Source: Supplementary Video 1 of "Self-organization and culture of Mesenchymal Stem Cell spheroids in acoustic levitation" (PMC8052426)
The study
The authors build a small transparent PDMS chip with a cylindrical cavity closed by an ultrasonic transducer (about 2 MHz) at one end and a glass cover-slip acting as acoustic reflector at the other. The standing wave has several pressure nodes along the cavity axis, meant to hold suspended particles or cells without contact. The chip is intended for culturing human adipose-derived mesenchymal stem cells.

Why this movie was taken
It is a test of the device without living cells. The cavity holds a suspension of 10 µm polystyrene beads, close to the size of the target cells. A USB digital microscope views the cavity from the side; there is one panel, no fluorescent marker, and bead material appears bright on a dark background. The printed clock runs from 00h00m to 93h00m over 187 frames, so about 30 min per frame. Scale bar 1 mm. When the ultrasound was switched on relative to 00h00m, and whether fluid was being perfused, are not stated.

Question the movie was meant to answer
How do beads in the ultrasound field arrange themselves, and does their arrangement or position change over a long recording?

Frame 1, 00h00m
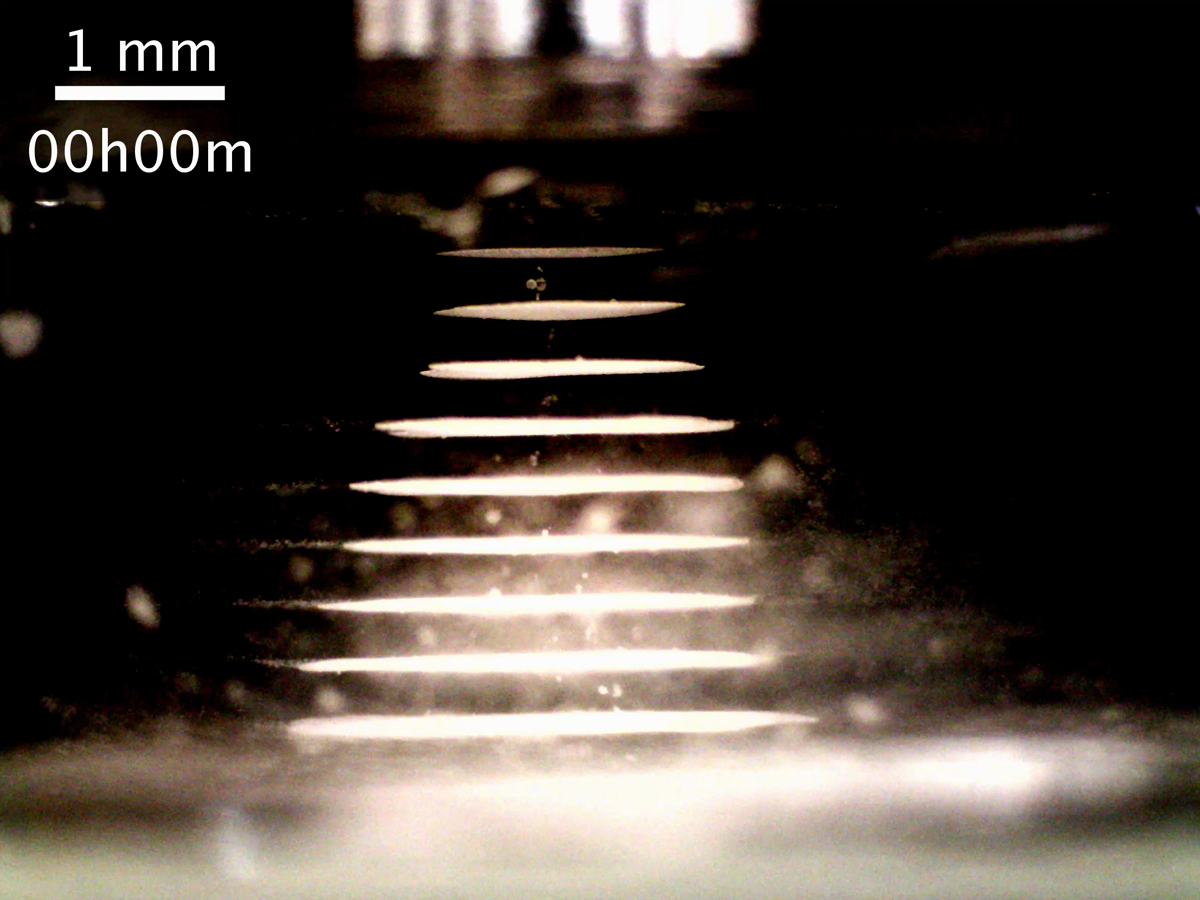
The polystyrene beads stand in for cells here: nothing in the cavity is alive, so the movie tests whether the sound field alone can hold cell-sized objects in place. The transducer's wave and its reflection from the glass form a standing wave. Polystyrene, like most cells, is denser and stiffer than water, so the axial radiation force drives it to the pressure nodes, half a wavelength apart. Weaker lateral forces typically draw particles toward the axis, and scattering between neighbours helps pack them into sheets. Gravity, streaming, warming and any drift in resonance could disturb this balance, and the long recording will show whether they do.

At 00h00m the beads are already levitated, so trapping preceded the clock. They form nine separate layers seen nearly edge-on, about 0.35 mm apart, which matches the roughly 0.37 mm half-wavelength expected at 2 MHz in water. The layers widen from about 1.3 mm at the top to 3 mm at the bottom, probably because lower nodes captured more beads or confine them less tightly sideways. Faint bead trails extend some lower layers along their nodal planes, suggesting incomplete lateral gathering. The specks between layers could be untrapped clumps or material on the walls; one frame cannot tell.

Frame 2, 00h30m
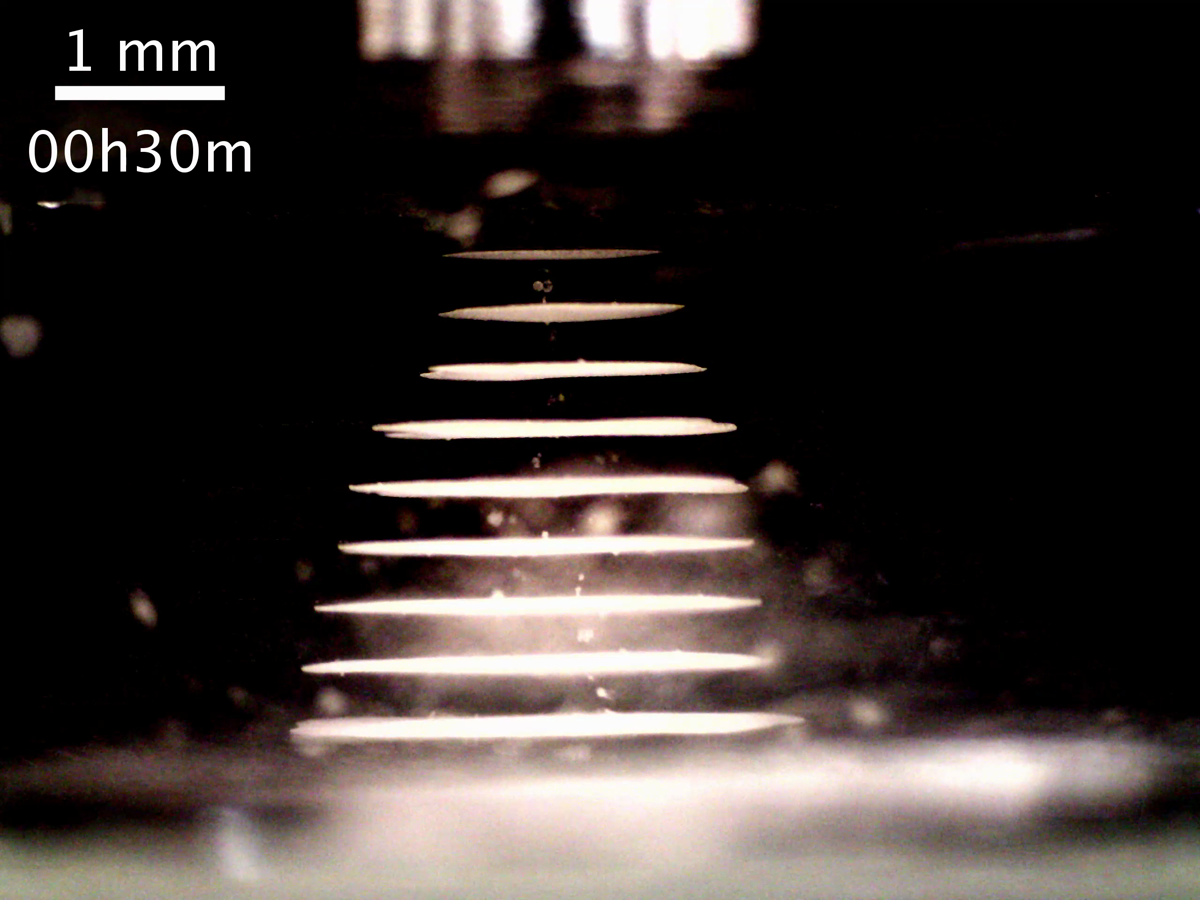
The sound field appears to have finished sweeping stray beads sideways into the layers. At the start, loose beads trailed up to about 0.5 mm beyond one edge of several middle and lower layers. Now those trails are almost gone and the edges are crisp, while the layers keep nearly the same width. Lateral radiation force, perhaps helped by attraction between neighbouring beads, probably drew them inward. Loss to streaming or settling is also possible, and a slightly darker image may hide some faint beads.

All nine layers keep their spacing. Their tiny common shift is shared by fixed background marks, so it is not bead drift.

The specks near the axis remain roughly midway between layers, where pressure antinodes should lie. That makes free or wall-bound bead clumps less likely. They may instead be compliant solids such as silicone debris: PDMS particles are known to gather at antinodes [PMC3706277]. Free gas bubbles fit poorly. The two round bodies between the top layers are about 60 µm across, far above the few-micrometre size that resonates near 2 MHz, and bubbles driven above resonance should go to the nodes, as beads do [PMC6187510]. The specks' identity is unproven.

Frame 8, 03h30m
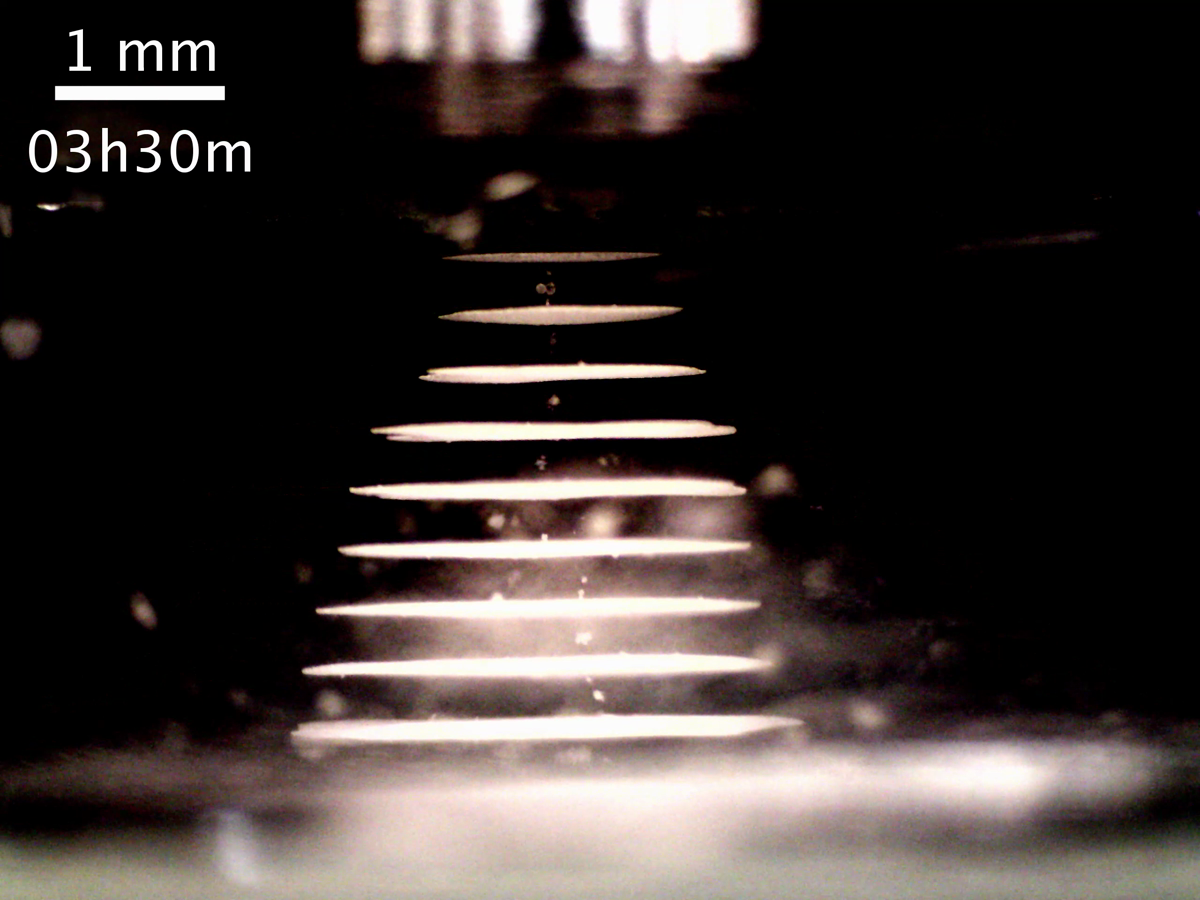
The standing wave is actively holding the beads in a steady state. A free 10 µm polystyrene bead should sink roughly 2–3 µm/s in water, crossing one layer spacing in about two minutes, yet after three more hours all nine layers remain at their nodes with unchanged spacing. Their slight common downward shift is again shared by marks on the chip. Stable spacing argues against any large change in drive frequency or sound speed.

The packed beads seem locked together: widths change by no more than about 20 µm, and the split edge of the fourth layer from the top persists. Streaming strong enough to erode or continuously turn the layers would probably have altered these outlines, though an edge-on view hides movement within a sheet.

Only the specks between layers rearrange. Between the third and fourth layers, a faint loose group gives way to one compact speck by 01h00m, then stays put. This suggests suspended material gathering or reorienting rather than wall debris; its identity remains open.

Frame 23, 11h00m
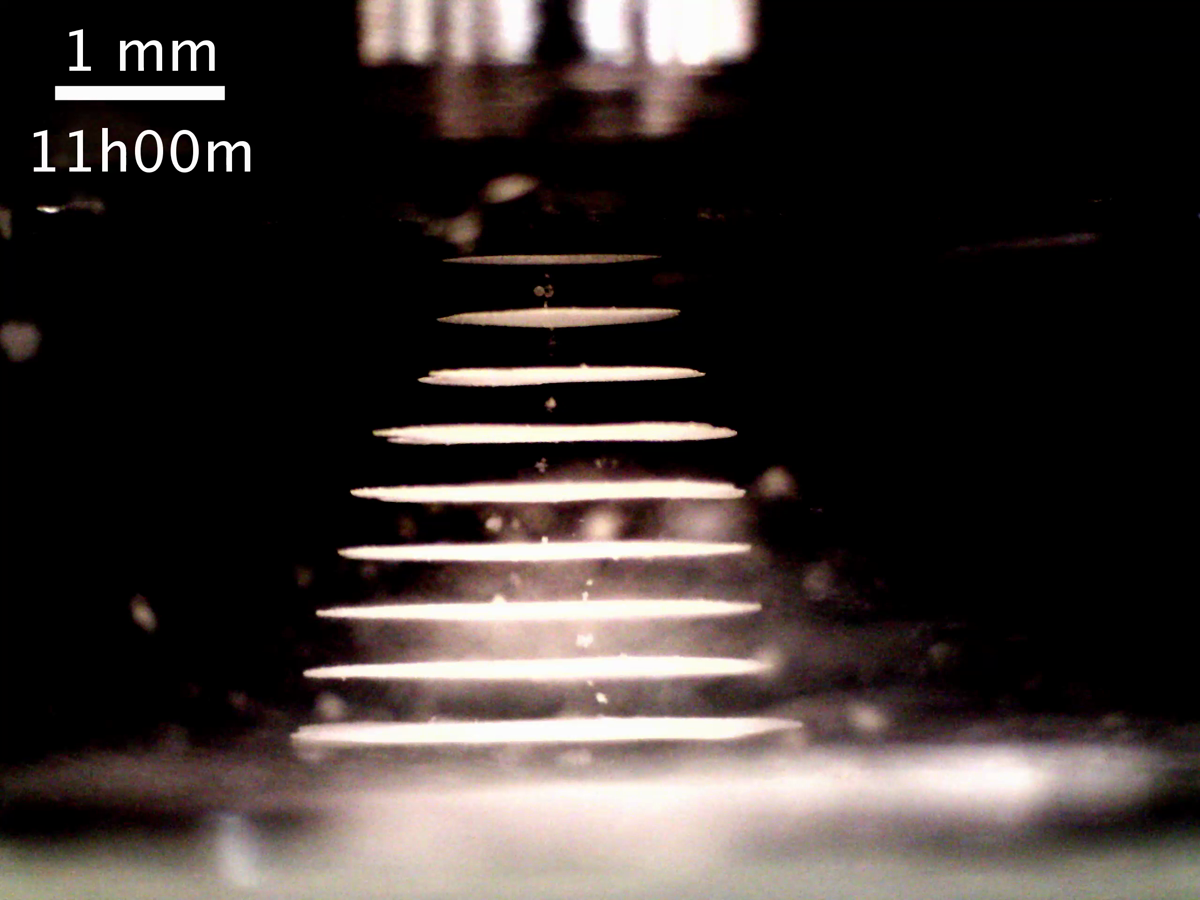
The standing wave keeps the beads trapped in the same steady state for another 7.5 hours. All nine layers keep their spacing and, within about 20 µm where the edges are bright enough to judge, their widths, and no bead trails reappear beside them. Their slight common descent is again matched by marks on the chip, so the beads are not sinking. Any slow warming, gas build-up or loss of acoustic power has not been enough to shift the nodes or release a visible number of beads.

The only hint of rearrangement is at the split edge of the fourth layer from the top. It looks slightly more compact by 10h00m, perhaps because a few loosely stacked beads settled into the sheet, though the change is near the measurement limit.

The specks are more mobile. The one between the seventh and eighth layers moves nearly 40 µm sideways by about 7h30m and then comes back, while its neighbour in the gap above creeps about 30 µm one way. The nearby layer edges stay put and the specks keep their heights. This supports suspended material that the field confines less tightly sideways than along the axis, carried perhaps by very slow local flow.

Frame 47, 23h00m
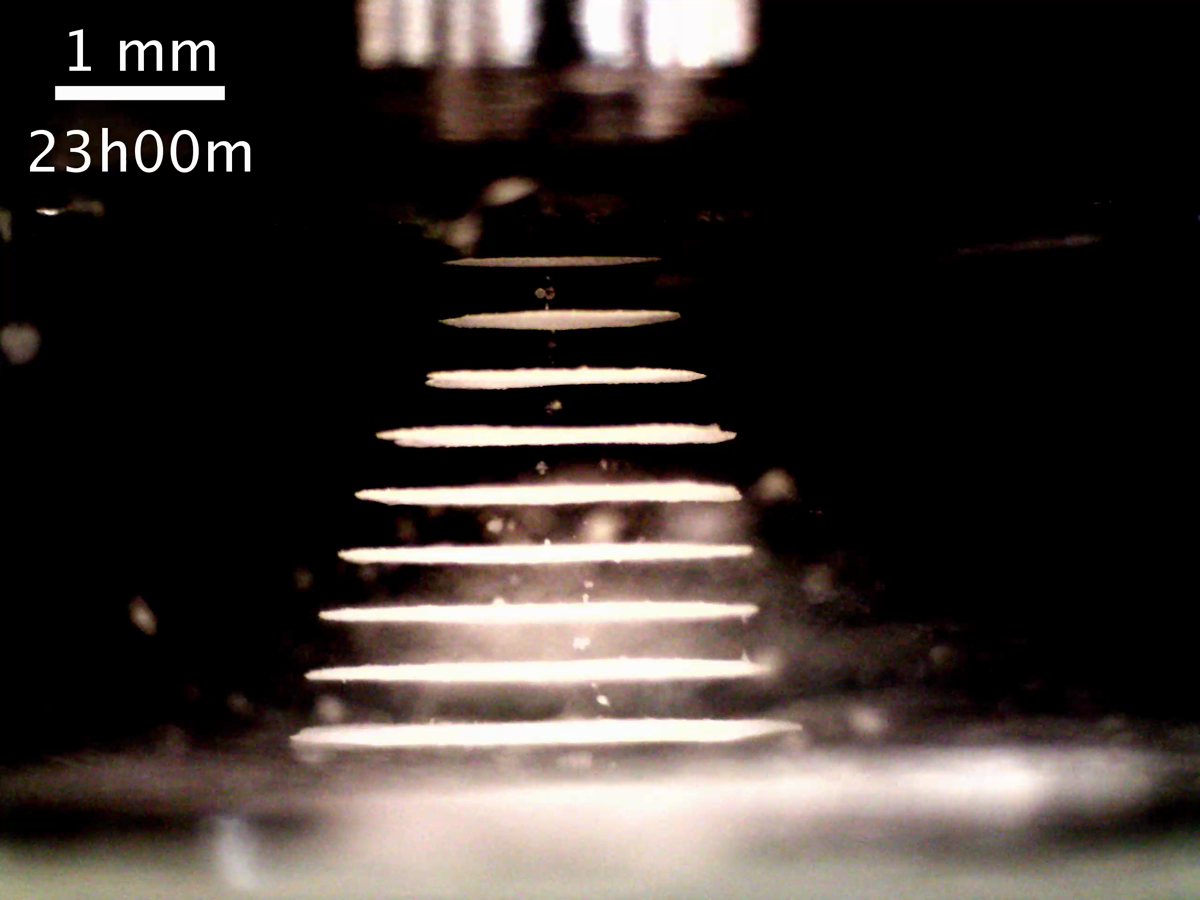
The sound field still holds all nine bead layers at their nodes, but within the layers the rims have begun to reorganise. Layer spacing is unchanged, so the axial trap looks as stable as before. The fifth layer from the top starts narrowing by about 15h and the third from about 18h, each by roughly 40–50 µm, a few bead diameters; the second, fourth, seventh and eighth lose about 20–25 µm. Some tapered edges become blunter and a step appears at one rim of the fourth. From about 18h a point grows down from the seventh layer's rim and a spur rises from the eighth directly opposite it.

Lateral radiation force and attraction between beads are probably pressing the rims inward, so that edge beads stack or buckle out of the sheet. Slow turning of an irregular sheet, or loss of a few beads, could look similar from the side, though no released beads are visible. The beads are therefore less firmly locked together than I suggested at 03h30m: the layers hold position but can still creep and repack over hours.

The speck between the seventh and eighth layers meanwhile swings about 95 µm one way by 19h and comes most of the way back, far more than the layers around it. A slow local circulation, or a shallow trap that shifts, could carry it.

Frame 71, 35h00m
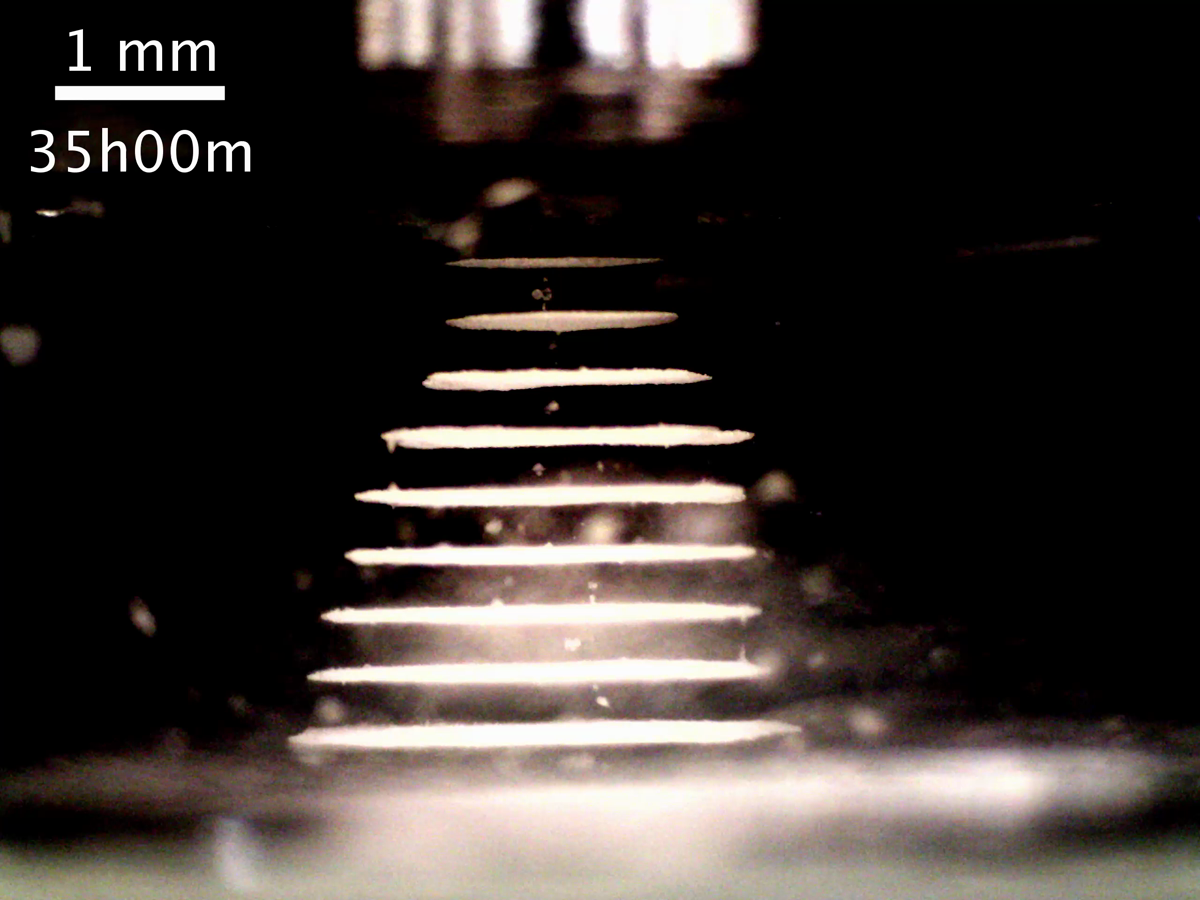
The sound field still holds all nine bead layers at their nodes, but some layers keep changing shape in ways that simple inward packing cannot explain, and loose material now appears at their edges. The fourth layer from the top extends on one side by roughly 90 µm, mostly by 29–31h, while its opposite rim retreats about 30 µm. The third widens by about 50 µm, the second narrows by nearly 40 µm, and both rims of the sixth shift the same way by about 20–40 µm.

Short-lived additions accompany this. A thin tail extends from the second layer at 23h30m–24h30m, specks hover beside the fourth layer's extending rim at about 25–27h, and a tongue about 90 µm long juts from the fifth at 28–29h30m and has mostly gone by 30h. A bright clump hangs beside the eighth from about 32h30m. Loose beads or debris therefore reach the rims and sometimes leave again, so gain of material may explain the fourth layer's growth as well as slow turning or sideways sliding would.

A point rises from the fifth layer by about 25–27h; a small hook then drops from the fourth layer's retreating rim above it from about 30h30m and lengthens, leaving a gap of about 0.2 mm. Rim beads may be stacking slightly off their nodes.

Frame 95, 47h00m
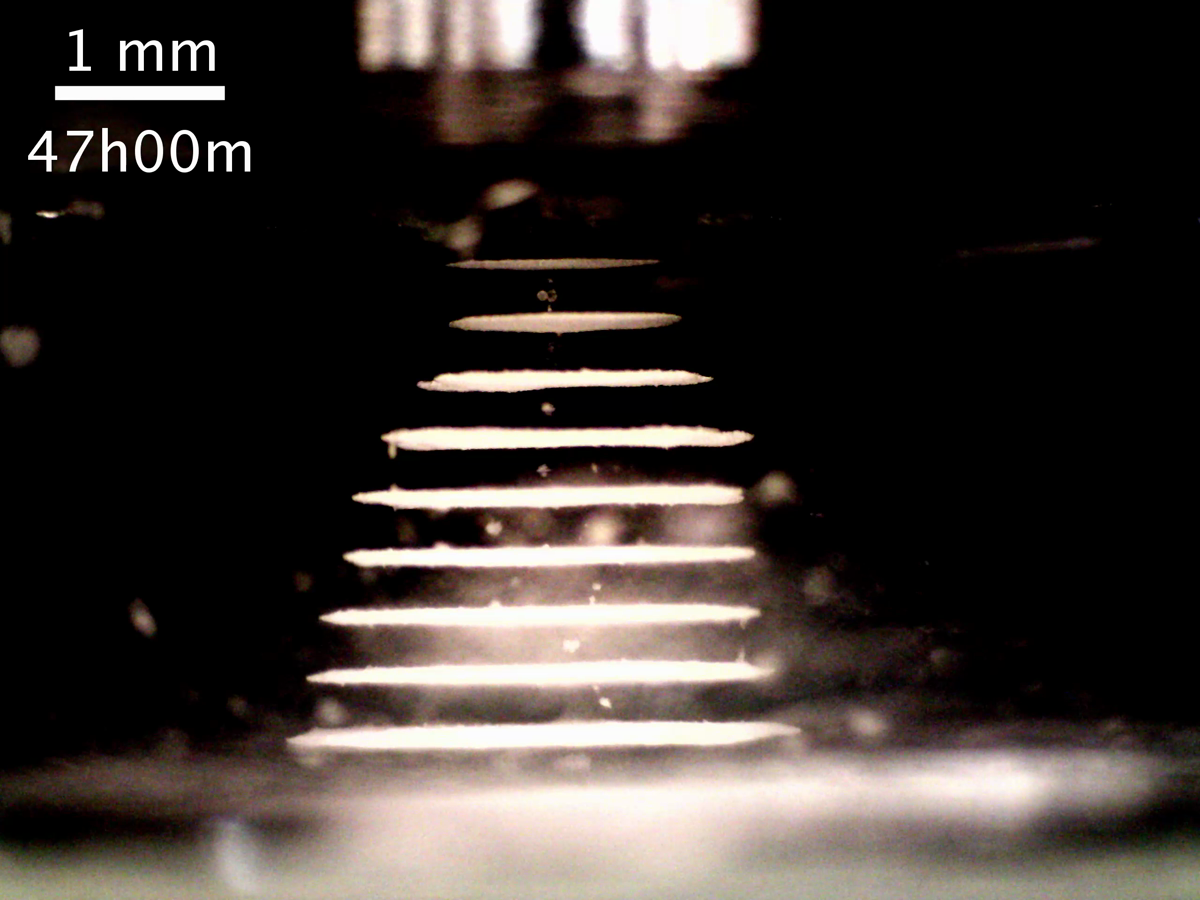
The sound field still holds all nine bead layers at their nodes with unchanged spacing, and most layers have stopped changing shape. The fourth layer keeps its new width, and its hook, about 20 µm longer, still faces the point rising from the fifth. Continuous turning should have carried these features out of profile, so local rim rearrangement explains more of the change. Facing projections also persist between the seventh and eighth layers, possibly where the local field lets beads stack off the nodal plane.

The third layer remains the most mobile. One rim jumps out by about 60 µm within half an hour at 40h, reaches roughly 85 µm, and is mostly back by 44h30m, while the opposite rim ends about 30 µm farther out. The second layer draws in one rim by about 35 µm. A loose bright clump and smaller specks stay outside the middle layers from about 36h30m, drift inward until 42h30m, and have vanished from view by 43h. Loose material is therefore circulating around the stack, and its gain and loss could explain the third layer's brief extension.

The speck between the seventh and eighth layers swings about 70 µm out and back, returning close to its start. The one in the gap above moves the opposite way, ruling out camera shift and suggesting slow local circulation.

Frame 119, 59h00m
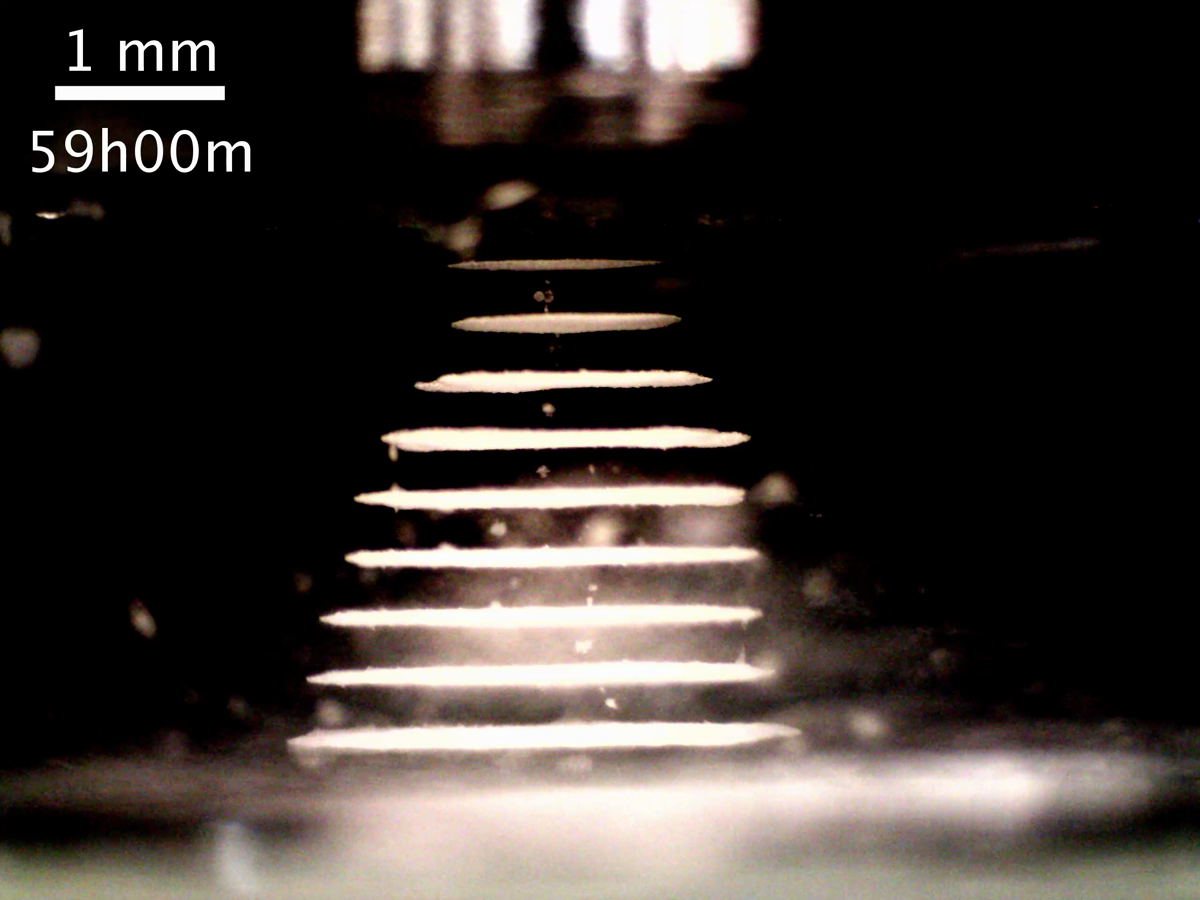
The standing wave still holds all nine bead layers at their nodes, and the repacking seen from about 15 to 44h has now largely stopped. Rim positions change by no more than about 20–25 µm, even in the third layer, which was the most mobile before. The fourth layer's hook still faces the point on the fifth and has crept about 20 µm closer, and the projections between the seventh and eighth layers persist. This further weakens continuous turning. The beads have probably settled into a jammed arrangement, although movement within a sheet would be hidden.

The specks between layers move more. The one between the seventh and eighth layers drifts about 20 µm one way until 51h, then travels about 90 µm back, mostly at 53–57h, ending where it stood at 41h. The one in the gap above again moves the opposite way, by about 20–25 µm. The same out-and-back swing has now recurred with turning points at about 19, 34 and 51h, while the two specks move largely in opposition. A repeating, opposed motion suggests slow circulation between the layers, or sideways traps that shift together; at about 5 nm/s either driving force must be very weak. The cause of the rhythm is not visible here.

